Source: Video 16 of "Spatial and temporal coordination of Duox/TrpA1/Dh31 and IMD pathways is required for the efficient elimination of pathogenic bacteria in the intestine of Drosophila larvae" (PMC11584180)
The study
The authors feed Drosophila larvae food containing GFP-producing bacteria, either pathogenic or harmless, and follow the bacteria live through the body wall. They compare control larvae with mutants in gut signalling and immune genes.

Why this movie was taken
It is one of a set on mutants of the IMD immune pathway, which controls antimicrobial peptide genes. It shows one third-instar larva mutant for Relish (Rel E20), the NF-kB transcription factor of that pathway. The larva ate yeast mixed with GFP-labelled Erwinia carotovora carotovora (Ecc15, an opportunistic Gram-negative bacterium) for 1 h, then was moved to a glass slide in a wet chamber without food. Green is fluorescence; the bacteria carry GFP. Single panel, whole larva, macroscope, one image every 5 min for 12 h. The red printed clock (hours first) runs from about -4 h to 8 h; what its zero marks is not stated. No scale bar; the head-tail orientation is not labelled.

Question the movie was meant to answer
In a larva lacking Relish, where in the gut are the ingested bacteria, what happens to their fluorescence over time, and how does the larva fare?

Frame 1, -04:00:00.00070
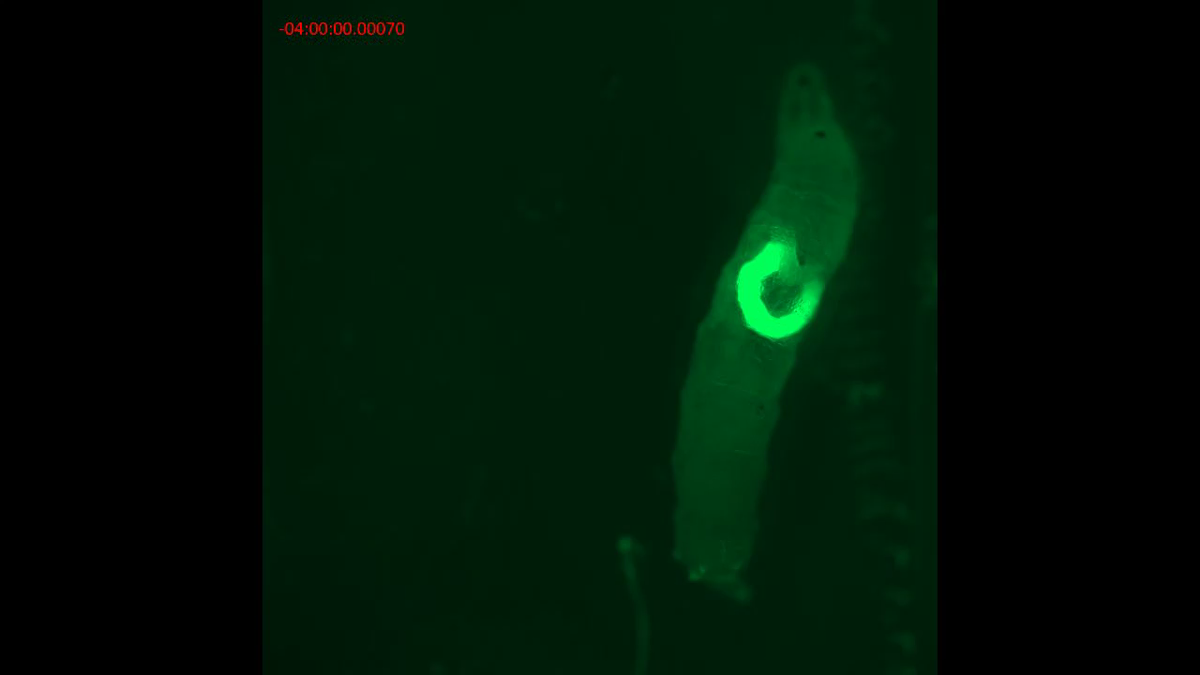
The larval gut is a muscle-wrapped epithelial tube: the foregut delivers food to the midgut, where enzymes and an acid zone process it, and peristalsis moves the remains to the hindgut. Swallowed bacteria can be expelled, held in place or killed. In the IMD pathway, Gram-negative peptidoglycan activates Relish, which switches on antimicrobial peptide genes in the gut and fat body. This larva lacks Relish, so that induction should be largely lost, while oxidants, digestion and gut motility may still act. The experiment therefore asks whether Ecc15 can be confined without it, and whether confinement is enough to kill the bacteria and spare the host.

The larva now holds its GFP-labelled meal in one intensely fluorescent, C-shaped stretch of gut. The tapered end with apparent dark mouthparts is probably the head, which places this loop in the front half of the body, most likely the anterior midgut. No comparable signal fills the gut behind it, so the bacteria are concentrated there, but one frame cannot separate active retention from a recent meal still in transit. The weak body-wide glow is probably autofluorescence and scattered light, not evidence of spread into the hemolymph. The loop looks saturated, so modest changes in bacterial signal could be hidden. Whether the larva is moving cannot yet be judged.

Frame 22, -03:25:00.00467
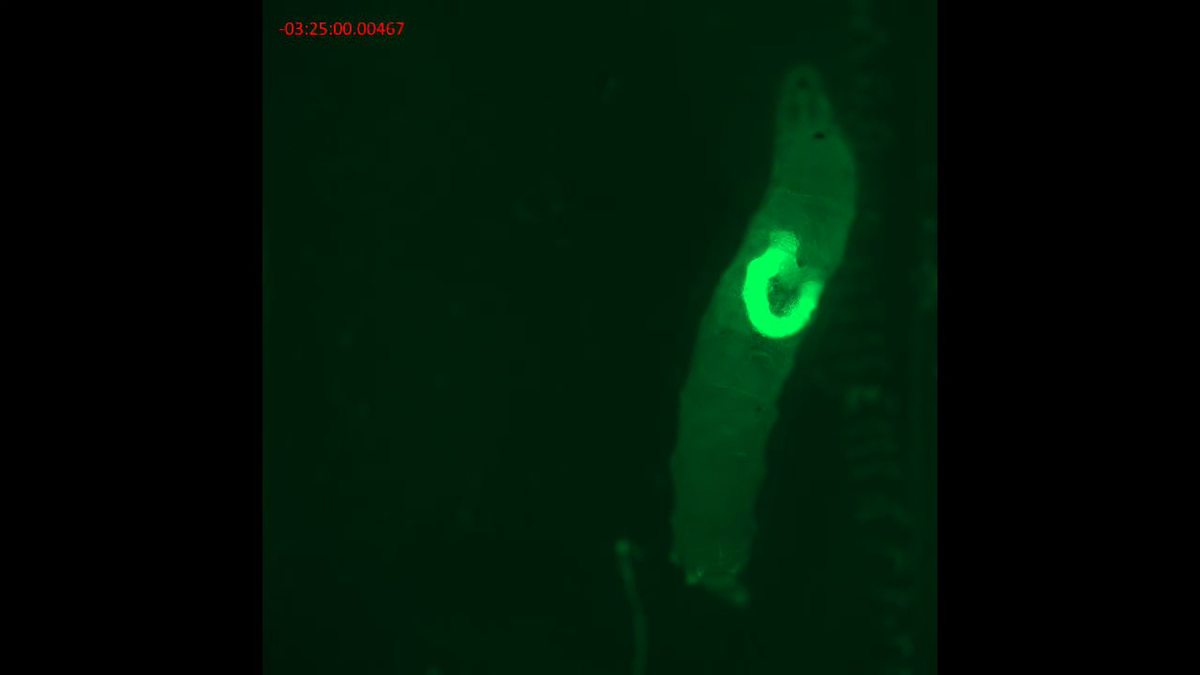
The gut is still holding the Ecc15 meal in the same anterior loop. After 35 minutes no GFP-filled stretch has appeared behind it, which favours retention over ordinary onward transit, though slow transit is not excluded. The loop is not inert. It gradually becomes narrower from side to side, while the dim patch at its headward end brightens into a short, distinct extension, mostly in the second half of the interval. Visceral muscle is probably squeezing or repositioning this segment, pushing some contents headward or bringing a filled portion closer to the body wall. Bacterial growth there is a weaker explanation, because the patch brightens as the loop changes shape.

The larva barely changes posture or position, whereas an unrestrained third instar would normally crawl. It may be immobilised or affected by the infection. The slow change in the gut hints at surviving gut muscle activity but does not prove it. The GFP remains strong, so there is no sign yet of bulk bacterial killing.

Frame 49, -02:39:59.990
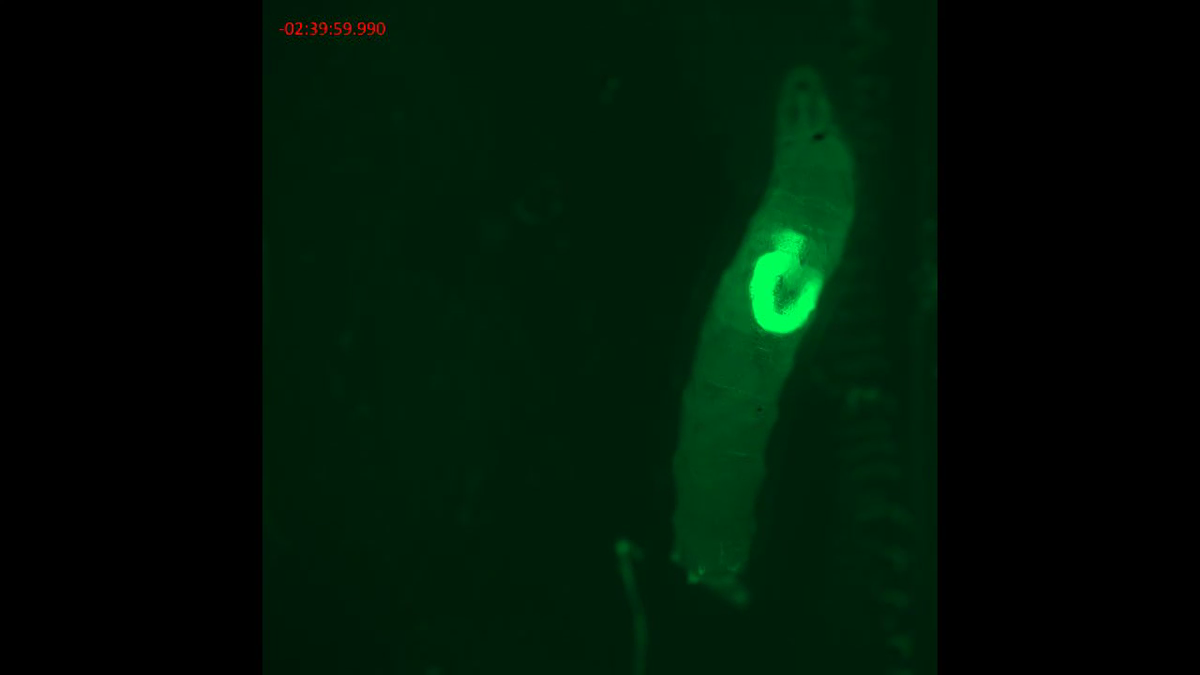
The Relish mutant gut is still confining the Ecc15 meal: 80 minutes into the recording, no GFP-filled stretch has appeared behind the loop. This further favours a halt in transit over a meal simply passing through, and if so, the halt does not require Relish-driven gene induction. A plausible route is gut signalling to visceral muscle: in adult flies, oxidants acting through TrpA1 in enteroendocrine cells release the peptide Dh31 and trigger gut contractions. Whether that operates here cannot be seen, and low motility without food could also contribute.

The loop tightens slightly, mostly near the end of the interval, and its headward extension stays filled. Slow muscle tone or a small shift of the gut would explain this better than bacterial growth. The GFP remains strong, giving no sign of bulk killing, though saturation could hide modest loss or growth. The larva stays nearly motionless, so its condition remains uncertain.

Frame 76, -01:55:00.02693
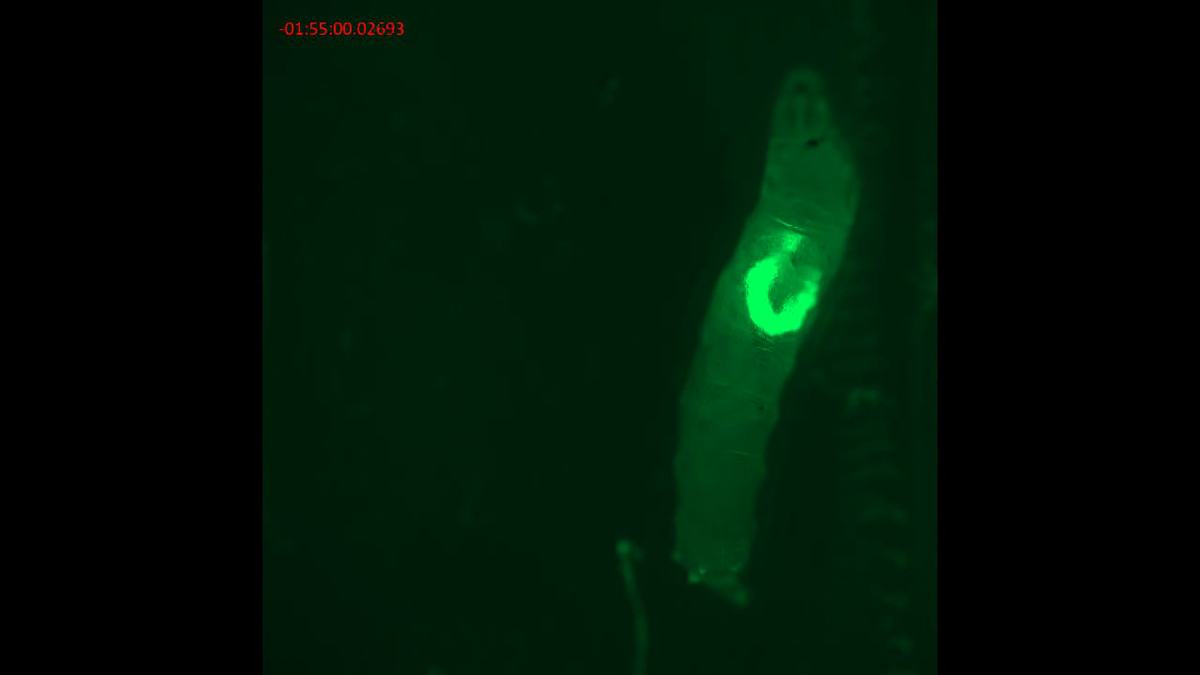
The gut still holds the Ecc15 meal in the anterior loop two hours into the recording, with no GFP-filled stretch behind it, so the block on onward transit persists without Relish. Its wall now seems to pinch unevenly: late in the interval the smooth loop becomes scalloped, mainly along its outer limb, and the headward extension narrows. Local contraction of circular visceral muscle around the contents would explain this, although rotation of the loop or patchy loss of bacterial signal could look similar. The GFP remains intense, giving no evidence of bulk killing.

The body wall also changes. About midway through, a transverse fold appears just ahead of the loop and persists, while the dark spot near the head shifts slightly tailward and the rear end stays put. The front segments have therefore shortened a little, probably through body-wall muscle contraction, which would mean the larva is still alive. Passive slackening or water loss could also crease the cuticle, and there is still no crawling.

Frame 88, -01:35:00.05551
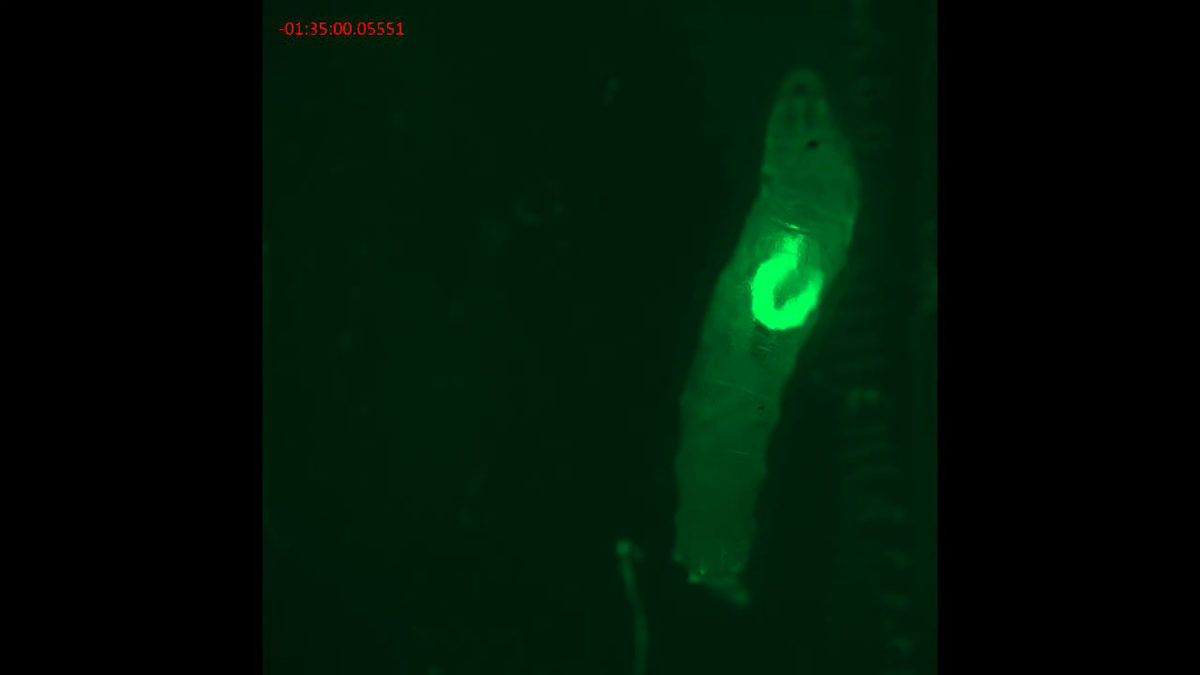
The anterior gut is still reshaping itself around the Ecc15 meal without passing it on. Over 20 minutes the loop closes from an open C towards a ring: first the limb that ended short of the headward extension lengthens to meet it, then the scalloped outer limb smooths, and finally the whole loop becomes slightly more compact. No GFP-filled stretch appears behind it. Visceral muscle is probably relaxing in some places and tightening in others, letting contents slide within the confined segment. A slow tilt of the loop could produce part of the same change.

Because the scalloping was reversed, patchy bacterial loss, which I had left open, now looks less likely than temporary pinching or rotation. Regrowth is also unlikely to restore a smooth outline so fast. The GFP stays intense, so there is still no sign of bulk killing.

The head and rear hold position and the body fold persists, so the gut changes shape while the larva makes no locomotor progress. That suggests living gut muscle, but does not settle the larva's health.

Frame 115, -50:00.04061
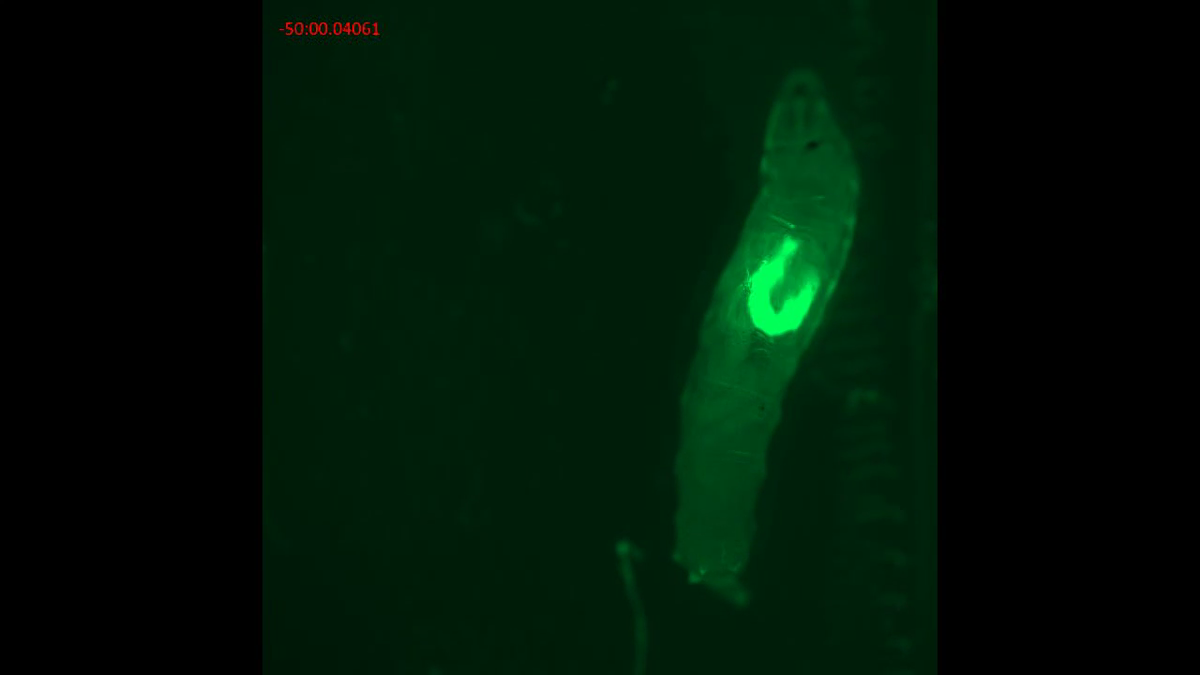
The gut keeps the Ecc15 meal in the same anterior segment, now 3 h 10 min into the recording, while that segment goes on changing shape. The near-ring opens on its headward side into a hook with a bright, solid stalk at about -1:20, recoils within one image to a rounder loop with a patchy stalk, and returns to the hook by the end, when the bend again reaches slightly further tailward. The extension and loop therefore look like one continuous filled tube, whose contents visceral muscle probably shifts back and forth; each swing of the bend covers only about 1% of body length. Tilting toward the body wall could also brighten the stalk. The earlier closure was thus reversible, not progressive constriction.

Still no GFP-filled stretch appears behind the loop, and the signal stays intense, so neither onward transit nor bulk killing is evident without Relish. Fine streaks sharpen along the flank beside the loop, probably cuticle folds or internal tissue catching scattered light; they do not show bacterial escape. The larva stays in place, its condition unresolved.

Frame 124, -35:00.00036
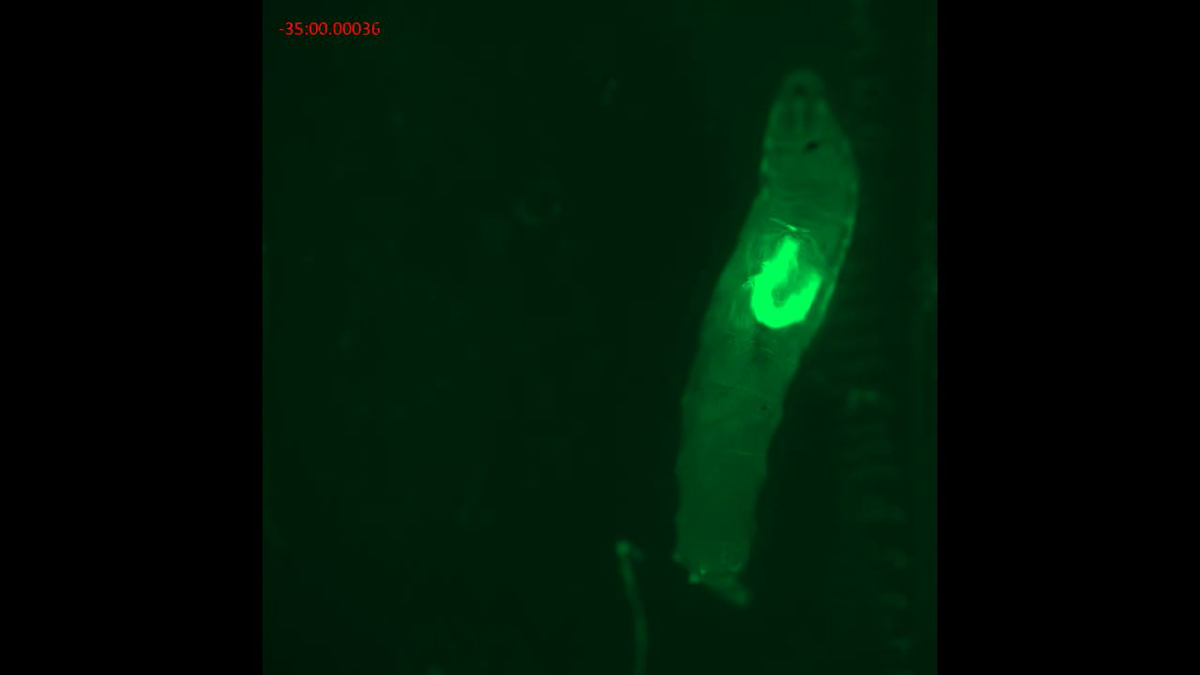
The gut is still working the Ecc15 meal back and forth within the same anterior segment, without releasing it. The tailward bend draws slightly headward while the headward stalk becomes thinner and patchier. Both then recover, and by the end the bend has drawn headward again with the stalk full. This small reversible movement fits living visceral muscle squeezing and relaxing around trapped contents, although shifts of the whole gut under the body wall could contribute. Individual gut contractions usually last seconds, so images 5 minutes apart catch only scattered phases, and their rhythm cannot be read.

No GFP-filled stretch appears behind the loop, and the signal remains intense, so confinement holds without Relish, with no visible bulk killing. The fine streaks beside the loop look branched and change as it shifts, so they are more likely gut-associated tracheae catching its light than the cuticle folds I suggested. The head and rear stay in place, leaving the larva's condition unresolved.

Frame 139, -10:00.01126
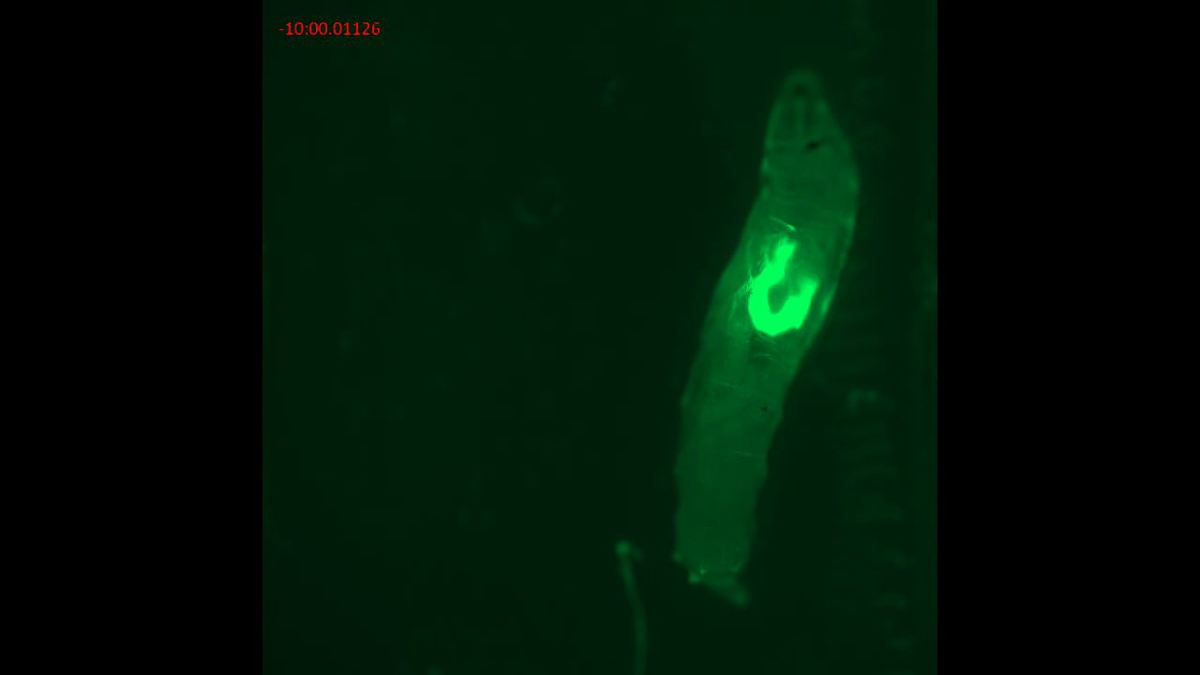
The anterior gut still holds the Ecc15 meal 3 h 50 min into the recording, and its latest movement reverses the previous one. The bend, which had been drawn headward, slides slightly tailward in the middle of the interval, pulls back a little, then settles tailward again. Meanwhile the limbs spread into a more open hook with a longer space between them. Visceral muscle is probably lengthening and narrowing the filled tube, although a slow tilt of the loop could also open the gap.

This small tailward shift is not release: the filled tube moves as one piece, and no GFP-filled stretch appears beyond it. Faint arcs just behind the bend are probably tracheae or tissue folds catching its light rather than escaped bacteria. The limbs look slimmer but remain intensely fluorescent, so reshaping explains this better than bulk killing. Confinement therefore persists without Relish. The head, rear and body outline hardly change, so the larva's health remains unresolved.

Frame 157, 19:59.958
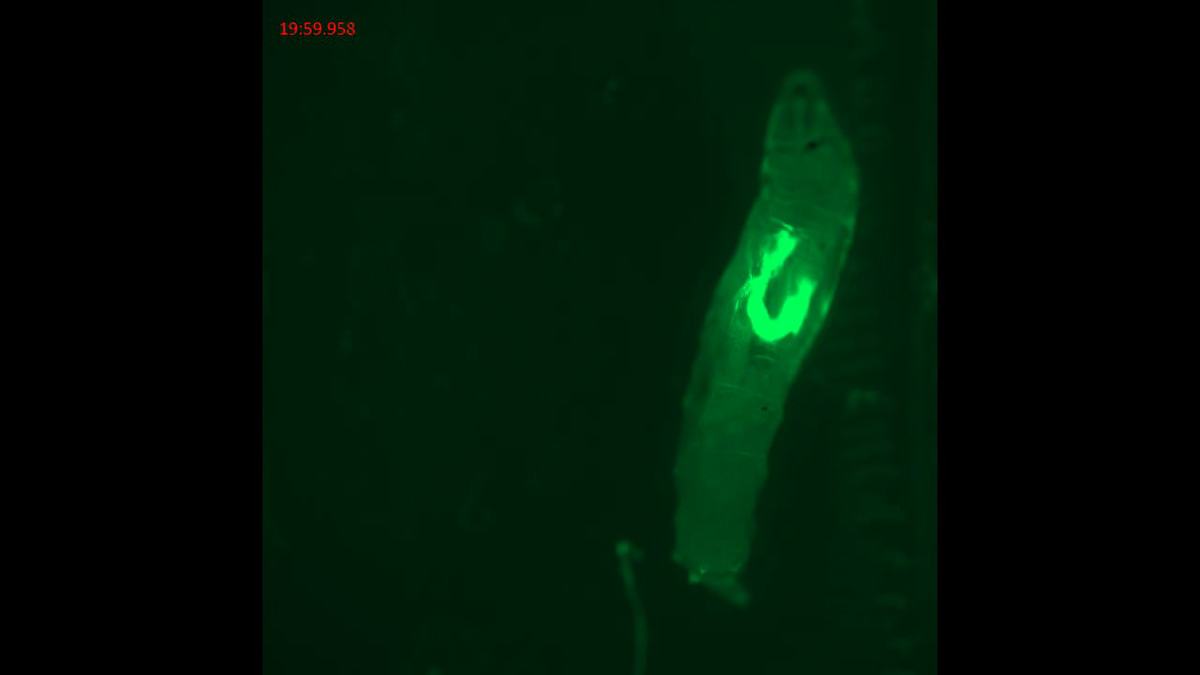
The anterior gut is stretching around the Ecc15 meal rather than releasing it. Over 30 minutes the bend creeps tailward while the tip of the stalk advances headward. The limb below the stalk thins, and late in the interval the stalk turns ragged. Because the two ends move in opposite directions, the filled tube is probably elongating and narrowing, not simply sliding through the body. Circular visceral muscle tightening while longitudinal muscle relaxes would do this, as in the lengthening I proposed earlier, although tilt of the loop could contribute.

No GFP-filled stretch appears behind the bend 4 h 20 min into the recording, so confinement still holds without Relish. The thinner limb and ragged stalk could reflect some local bacterial loss, but squeezing explains them more simply while the rest stays intensely fluorescent. Nothing changes abruptly as the clock passes zero. The head and rear stay in place, but a dim lengthwise hollow is becoming distinct along one flank just behind the loop, beside a brighter central strip. The body wall is probably starting to sink there, through slackening or water loss, while the gut itself still moves.

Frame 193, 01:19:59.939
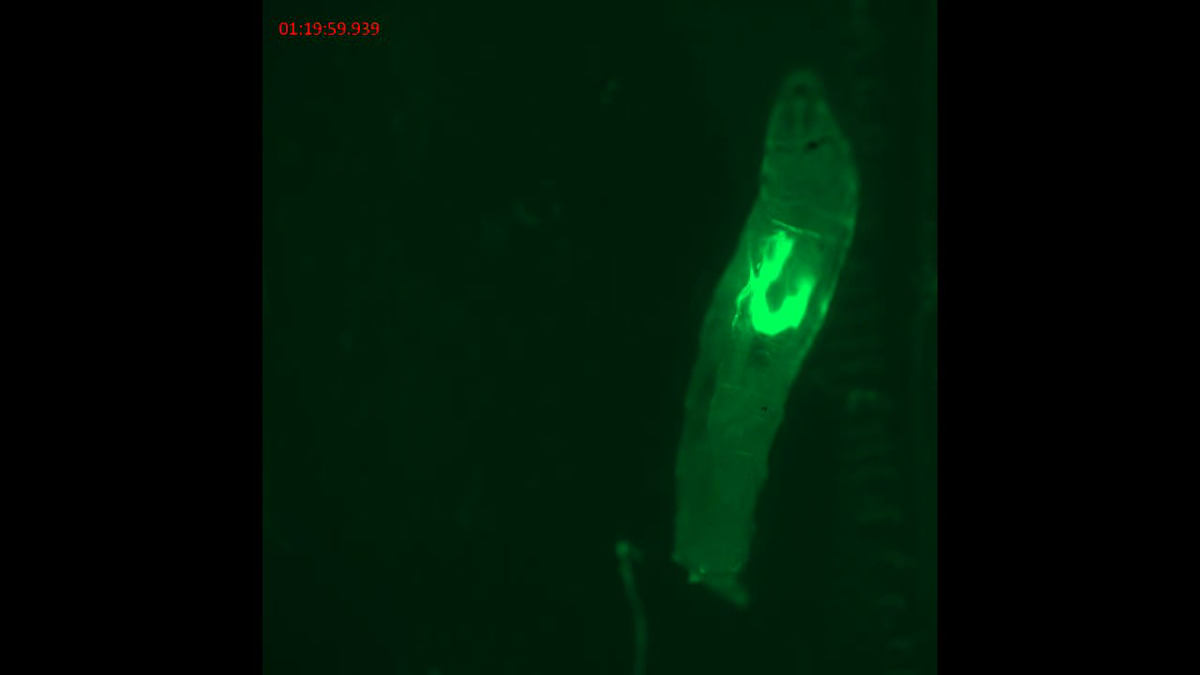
The anterior gut swings repeatedly between a stretched and a rounded loop, then begins to quiet, still holding the Ecc15 meal. The bend snaps headward by 0:30, extends again at 0:40, rounds at 0:45, extends at 0:50, rounds, and extends once more at 1:05, each time by about 1% of body length; each extension thins the limb below the stalk and each rounding refills it. Alternating contraction and relaxation of visceral muscle explains this reversal better than slow tilt, although images 5 minutes apart cannot show its true rhythm. After about 1:10 the swings become small, which could mean rest, fatigue or a failing larva.

No GFP-filled stretch appears behind the bend 5 h 20 min into the recording, and the loop stays intensely fluorescent, so neither release nor bulk killing is evident without Relish.

The branched streak beside the stalk sharpens and lengthens tailward, on balance, through these swings. A trachea coming closer to the body wall remains likely, but bacteria in adjoining tissue cannot be excluded; no diffuse body-wide rise suggests hemolymph spread. The transverse fold ahead of the stalk becomes clearer, and the hollow behind the loop becomes a distinct lengthwise crease by about 0:50. Slackening or water loss could cause both, so the body wall is creasing while gut muscle still works. The larva still does not crawl.

